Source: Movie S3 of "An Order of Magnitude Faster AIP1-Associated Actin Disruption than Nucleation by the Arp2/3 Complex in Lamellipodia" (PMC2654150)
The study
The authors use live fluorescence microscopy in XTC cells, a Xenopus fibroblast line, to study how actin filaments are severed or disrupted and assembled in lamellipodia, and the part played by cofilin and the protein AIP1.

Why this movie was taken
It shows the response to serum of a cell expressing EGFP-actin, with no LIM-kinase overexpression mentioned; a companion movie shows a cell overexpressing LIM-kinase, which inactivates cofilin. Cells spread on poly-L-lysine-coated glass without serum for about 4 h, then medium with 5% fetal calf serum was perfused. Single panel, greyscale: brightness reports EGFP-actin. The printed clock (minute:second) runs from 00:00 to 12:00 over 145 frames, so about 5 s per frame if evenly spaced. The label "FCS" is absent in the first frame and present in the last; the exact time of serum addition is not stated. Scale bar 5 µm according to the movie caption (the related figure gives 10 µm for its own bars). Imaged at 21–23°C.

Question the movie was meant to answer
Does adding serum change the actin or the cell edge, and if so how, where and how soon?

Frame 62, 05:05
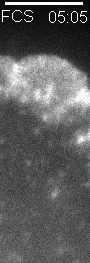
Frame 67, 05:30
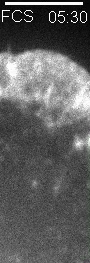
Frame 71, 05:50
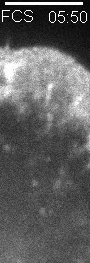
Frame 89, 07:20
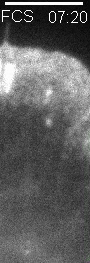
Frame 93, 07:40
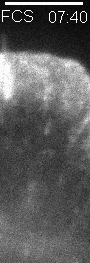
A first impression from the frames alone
One near-fixed actin site persists for about 6 min in a flowing network, linking structures the notes treated separately. Seen: the old-rim fragment of about 04:45-05:05, the central streak of 05:25-07:30 and the central focus of 07:50-11:15 all lie within roughly 0.3 µm of the same place in the sampled frames. The site brightens, elongates, fades and re-forms there. Nearby network moves inward at 1.5-2 µm/min, so about 10 µm of network should pass it. The old rim's apex arrived here and left a piece behind, so the site may have been seeded by the first rim. Known: nascent adhesions often form near the lamellipodium-lamellum boundary and can couple to retrograde flow. Inference: this is a substrate-held site that repeatedly captures or nucleates filaments, and may help fix the rear boundary and the crest ahead of it. On poly-L-lysine, a long-lived site of this kind would be notable.

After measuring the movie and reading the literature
A fixed actin spot in a flowing lamellipodium
In one serum-stimulated frog cell, a half-micrometre streak of actin stayed at one place near the back of the lamellipodium for about six and a half minutes, while its brightest part repeatedly drifted backward and reappeared near the front of the same place.

Counts first: this is one site, in one cell, in one movie, and no marker identifies it.

The lamellipodium that rebuilds after serum carries actin inward at about 1.5-1.8 µm/min (using the movie's 5 µm bar). A small streak near its rear keeps its place. A kymograph shows one narrow column with a horizontal bright band from about frame 52 to 136; three other columns show only oblique streaks. The site averages 1.40 times its flanks and exceeds 1.05 in 79 of 79 frames; the best of 160 control positions averages 1.04. Its mean position varies by about 2 px over seven phases, and it beats the sheared controls, 26.9 against 12.3. The first reader's three structures are therefore one place.

They are not one unmoving body. The brightest point drifts rearward in 7 of 8 episodes and restarts 7 times within 2 px of the same front position. How fast the material leaves is less certain: net slopes are below flow speed, 4 of 8 episodes contain a fast stretch, and 2 of 4 windows match flow speed.

A constant optical flaw or particle would not give a ratio running from 0.95 to 1.72. A pre-existing streak passing through is unlikely, because the excess is -5.7 upstream and 53.2 at the site. But whether the site captures arriving filaments or makes new ones is undecided: my correlation test lacks power, since its positive control passes with only one of three windows, and at that window raw site brightness does follow upstream flow. A thicker patch or fold also remains possible.

Two other inferences fare poorly. Seeding by the old rim is not established; an earlier streak of the same shape appears in averages but fails the shear test. A special role in setting the rear boundary is not supported.

Movies S2 and S4 cannot test this. In S1 two neighbouring lanes show fixed AIP1 bands, only a proxy.

Fig. 7A strips show the spot at constant height, but the passages read do not discuss it. The nearest paper describes stationary actin-rich puncta behind the lamellipodial tip at early adhesions, more dynamic on poly-L-lysine. XTC cells have thin lamellipodial adhesions with actin flowing over them. Serum-free poly-L-lysine gives no focal adhesions, though added serum may change that.

I conclude that the fixed site is real; an early adhesion is the likeliest cause but untested. What is left as new is a long occupancy with repeated restarts, in one cell. Paxillin or integrin with single-molecule actin would decide.

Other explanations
1. Unrelated spots passing one place at flow speed (about 5%). For: oblique movement inside the band, and the raw-brightness correlation with upstream at one window. Against: 7 restarts at one front edge, shear null beaten, none of 160 control positions matches, no upstream excess.
2. Fixed optical or camera gain, dirt or a particle on glass (about 3%). A constant gain or particle cannot give a site/flank ratio ranging from 0.95 (frames 25-31) to 1.72 with moving episodes inside it. At most 4 near-saturated pixels occur at the site in a frame.
3. Ventral actin assembly or a membrane-trafficking site without integrin, re-used (about 20%). Not separable with actin alone.
4. A fold, ruffle or thicker patch that brightens passing network (about 12%). For: part of the raw signal follows upstream flow. Against: narrow flow-aligned shape and one place for 6.5 min. Not excluded in single-focus epifluorescence.
5. A frozen piece of old rim as the whole story (under 1%): later bright parts move off and restart.

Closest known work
Nearest: PMC3863413 (opened), Myosin 1E. Same: stationary, actin-rich puncta behind the lamellipodial tip, with beta3-integrin, FHOD1, Arp3 and CARMIL, read as polymerisation sites at early adhesions. Differs: transient, fibronectin-dependent, and more dynamic and comet-like on poly-L-lysine. What is left as new: one place occupied for about 6.5 min with repeated restarts, on poly-L-lysine plus serum, in one cell.

PMC2535565 (opened), Alexandrova 2008. Same: nascent adhesions in the lamellipodium mark the fast-flow boundary, with dense material gathering there. Differs: flow slows behind them; on serum-free poly-L-lysine there are no focal adhesions and flow is uniform.

PMC10733299 (opened), XTC cells on poly-L-lysine plus laminin. Same: thin elongated adhesions in lamellipodia with actin flowing over them (20-50 nm/s) without local interference. Differs: follows talin and actin molecules; the passages read do not report repeated re-brightening of one actin site.

PMC3206032 (opened), ventral adhesive F-actin waves: they propagate, are larger and are inhibited on poly-L-lysine.

PMC12642665 (opened), model of flow and adhesion life cycle; only a general relation.

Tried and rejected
- Local production from missing upstream correlation: withdrawn, because the positive control is weak and raw site brightness follows upstream at one of three windows.
- All contents leaving at flow speed: narrowed. Net slopes are 0.2-1.2 px/frame; 4 of 8 episodes contain a fast stretch, 2 of 4 windows match flow speed.
- Periodicity: the autocorrelation peak near lag 25 frames rests on two main pulses.
- Pre-serum existence: seen in averages and template match, not significant against the shear null.
- Rear-boundary control: no offset, and no loss when the site fades.
- Cross-correlation speed at the site was near zero or slightly negative (-0.33 and -0.25 px/frame), as expected if the stationary envelope dominates; shear over all frames 66-136 gave 1.25, slower than flow upstream at 2.25, with flanks at 1.25.
- Single-line slopes over whole windows were spoiled by jump-backs.

